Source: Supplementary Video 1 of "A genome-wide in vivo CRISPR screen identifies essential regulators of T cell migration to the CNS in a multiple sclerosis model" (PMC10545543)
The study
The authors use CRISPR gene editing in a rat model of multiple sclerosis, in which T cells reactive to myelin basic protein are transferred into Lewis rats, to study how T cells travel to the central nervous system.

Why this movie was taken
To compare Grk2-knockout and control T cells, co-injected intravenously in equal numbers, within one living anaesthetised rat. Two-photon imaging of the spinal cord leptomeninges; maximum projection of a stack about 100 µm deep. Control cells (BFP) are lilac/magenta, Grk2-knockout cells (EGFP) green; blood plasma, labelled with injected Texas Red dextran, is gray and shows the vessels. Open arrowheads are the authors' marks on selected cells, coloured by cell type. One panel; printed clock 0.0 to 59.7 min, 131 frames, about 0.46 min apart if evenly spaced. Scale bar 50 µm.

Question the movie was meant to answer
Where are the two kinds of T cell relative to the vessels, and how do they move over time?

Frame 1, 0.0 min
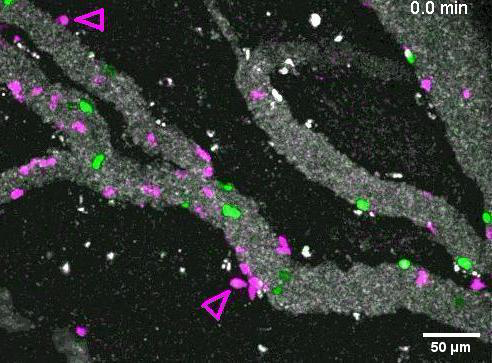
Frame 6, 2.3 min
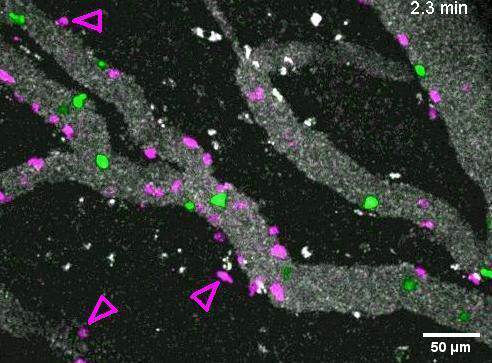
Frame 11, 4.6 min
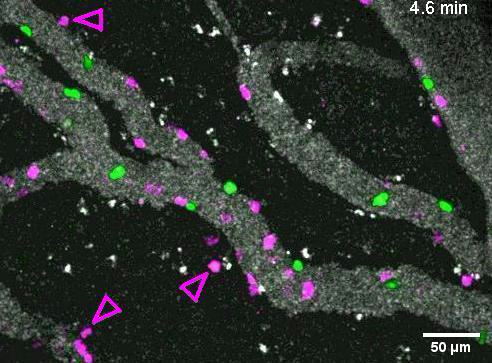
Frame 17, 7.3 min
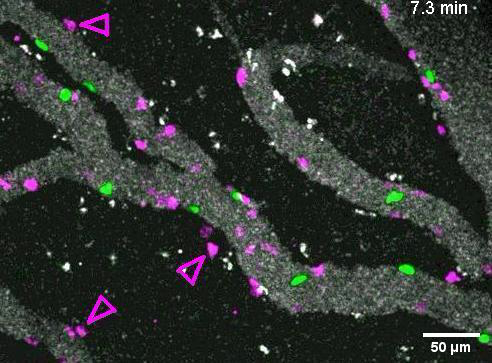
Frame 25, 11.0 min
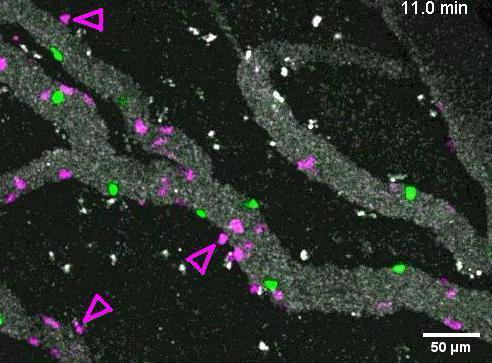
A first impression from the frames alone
Wall-associated T cells shift from mostly control to about half or more Grk2-knockout within one hour. Seen: my earlier counts gave about 20 controls and 8 knockouts per time point in the first 5 min, but about 10 controls and 12 knockouts in the last 5 min (28% to 55% knockout). The missing controls do not collect outside the vessels within view. Inference: knockouts may stay on the wall longer because they cannot cross or are slow to detach, while controls leave by crossing out of view, detaching or being delivered less. The background predicts an inside/outside difference but not a change in composition this fast. Focus drift and selective loss of dim BFP signal are the main rivals, although the remaining controls did not dim much.

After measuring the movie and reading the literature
Knockout share on one vessel tree rises
On one branching spinal-cord vessel in one movie, the counted share of T cells lacking Grk2 rose from about 30% to 54% in an hour, but few cells are involved, a neighbouring vessel did the opposite, and the cause (turnover of a few cells, lost signal, or longer stay) cannot be settled.

The cause of this shift could not be tested: a maximum projection hides depth, the blood ratio is unknown and labels were not swapped. My attempt to compare how long each type stays on the wall did not give a reliable answer.

T cells that cause disease in this rat model crawl on the inner wall of leptomeningeal vessels before crossing. The first reader saw controls give way to Grk2-knockouts on the main branching vessel, and suggested that knockouts linger because they cannot leave.

The count change is there. Within a registered mask of this vessel tree I counted 22.7 control and 9.7 knockout cells per frame in the first five minutes, and 10.8 and 12.6 in the last five: 30% to 54% knockout. All five detection thresholds agree, and 48% is reached before the dimmest minutes. But this is one vessel tree in one movie. Resampling whole tracks gives +0.18 with an interval of -0.04 to +0.39. Of the two vessels in view throughout, the other, with very few cells, fell from 40% to 24%.

Do knockouts stay longer? Their apparent loss rate is a third of the controls' (0.030 against 0.089 per minute), but many control endings are tracking breaks. With brightness matched it is 6 losses in 10 knockout tracks against 46 in 53, and the rates no longer differ clearly (p=0.16). Do more knockouts arrive? Merged tracks suggested 7 then 15, but 7 of 16 interior starts proved to be cells already there, leaving about 5 then 10, some appearing in place. Neither is shown. Controls did not build up outside the vessel. Unequal stay should also set a level rather than a drift, days after transfer (inference).

Imaging contributes an unknown part. Control cells dim by a fifth and knockouts do not; vessels leave and enter the field. Dimming early frames by the measured amount removes about one control cell, but halving their signal removes about seven of the twelve lost at the headline threshold. In the sibling movie the knockout share also rises in tissue outside the vessel as signal fades, so label-dependent detection can imitate the finding.

The paper reports that knockouts adhere and crawl but rarely extravasate, with intraluminal ratios that vary widely and unchanged integrins. I found no time course or dwell time. GRK2-S1PR1 blood retention is older, and detachment within such short movies is known.

I conclude that the counts changed as described, most likely through turnover of few cells with some loss of control signal. Retention as the driver is unproven and, I judge, unlikely.

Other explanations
1. Selective loss of BFP by dimming or axial drift as the main cause: about 30%. FOR: only control cells dim; vessels enter and leave view; sibling movie shows it in tissue; knockout cells are brighter, so survive loss better; scaling early frames by 0.5 at the threshold of the headline count takes controls from 22.8 to 15.4, about 7 of the 12 lost, but knockouts only 9.7 to 7.5. AGAINST: the median dimming seen is about 0.8, which costs only 1.3 controls at either threshold, and 0.5 costs 3 at the lowest threshold; knockouts rise in number; the loop goes the other way. A projection cannot test depth.
2. Knockouts stay on the wall longer (first reader), as driver of the drift: about 12%. FOR: merged-track loss rate 0.030/min (0.017-0.051; 32 tracks, 19 losses) against 0.089 (0.072-0.112; 107 tracks, 95 losses). AGAINST: many control endings are tracking breaks; at matched brightness 6 losses from 10 knockout tracks (0.035) against 46 from 53 control tracks (0.066), p=0.16. Published mean path and speed (my reading of Fig. 4g: 131/7.6 against 127/9) imply about 17 against 14 min. Integrins are unchanged in knockouts.
3. Changed blood composition or delivery: about 8%, not testable here.
4. Controls leave by crossing the wall: no build-up seen. Outside controls 3.3-4.9 early, 2.5-2.8 late; adjacent band 1.3-4.5 with one brief rise to 4.5 in the second-last block.

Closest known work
Nearest: PMC10545543 (the source, opened). Same: Grk2-knockouts adhere and crawl but rarely extravasate, via S1PR1. Differs: pooled counts, no time course. What is left as new is only an unreplicated count change on one vessel tree.
PMC7913175 (opened, passages): review of Arnon et al. 2011; GRK2-deficient lymphocytes resist S1PR1 desensitisation and enter lymph nodes poorly. Same principle, other organs.
PMC5387098 (opened, passages): mouse spinal cord; T cells arrest, crawl and detach within movies of 9-20 min, and one region drifts out of focus. Same turnover, no Grk2 comparison.
PMC10151683 (opened, one passage): outlines arrest, crawling and diapedesis.
Six searches found no closer result.

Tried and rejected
A first region mask selected background; numbers discarded. Speeds in a check used a wrong scale bar; corrected to 57 px per 50 um, median 6.9 um/min for both types, near the published 7-9. Raw loss rates rejected after the montage showed false endings. My own earlier claim that knockouts rose through more arrivals was withdrawn after inspection: 7 of 16 interior starts were not new cells. Uniform dimming at the measured size rejected as sole cause; stronger or depth-dependent loss is not rejected. Lateral drift and repeated frames rejected. The naive regression rejected as over-confident.

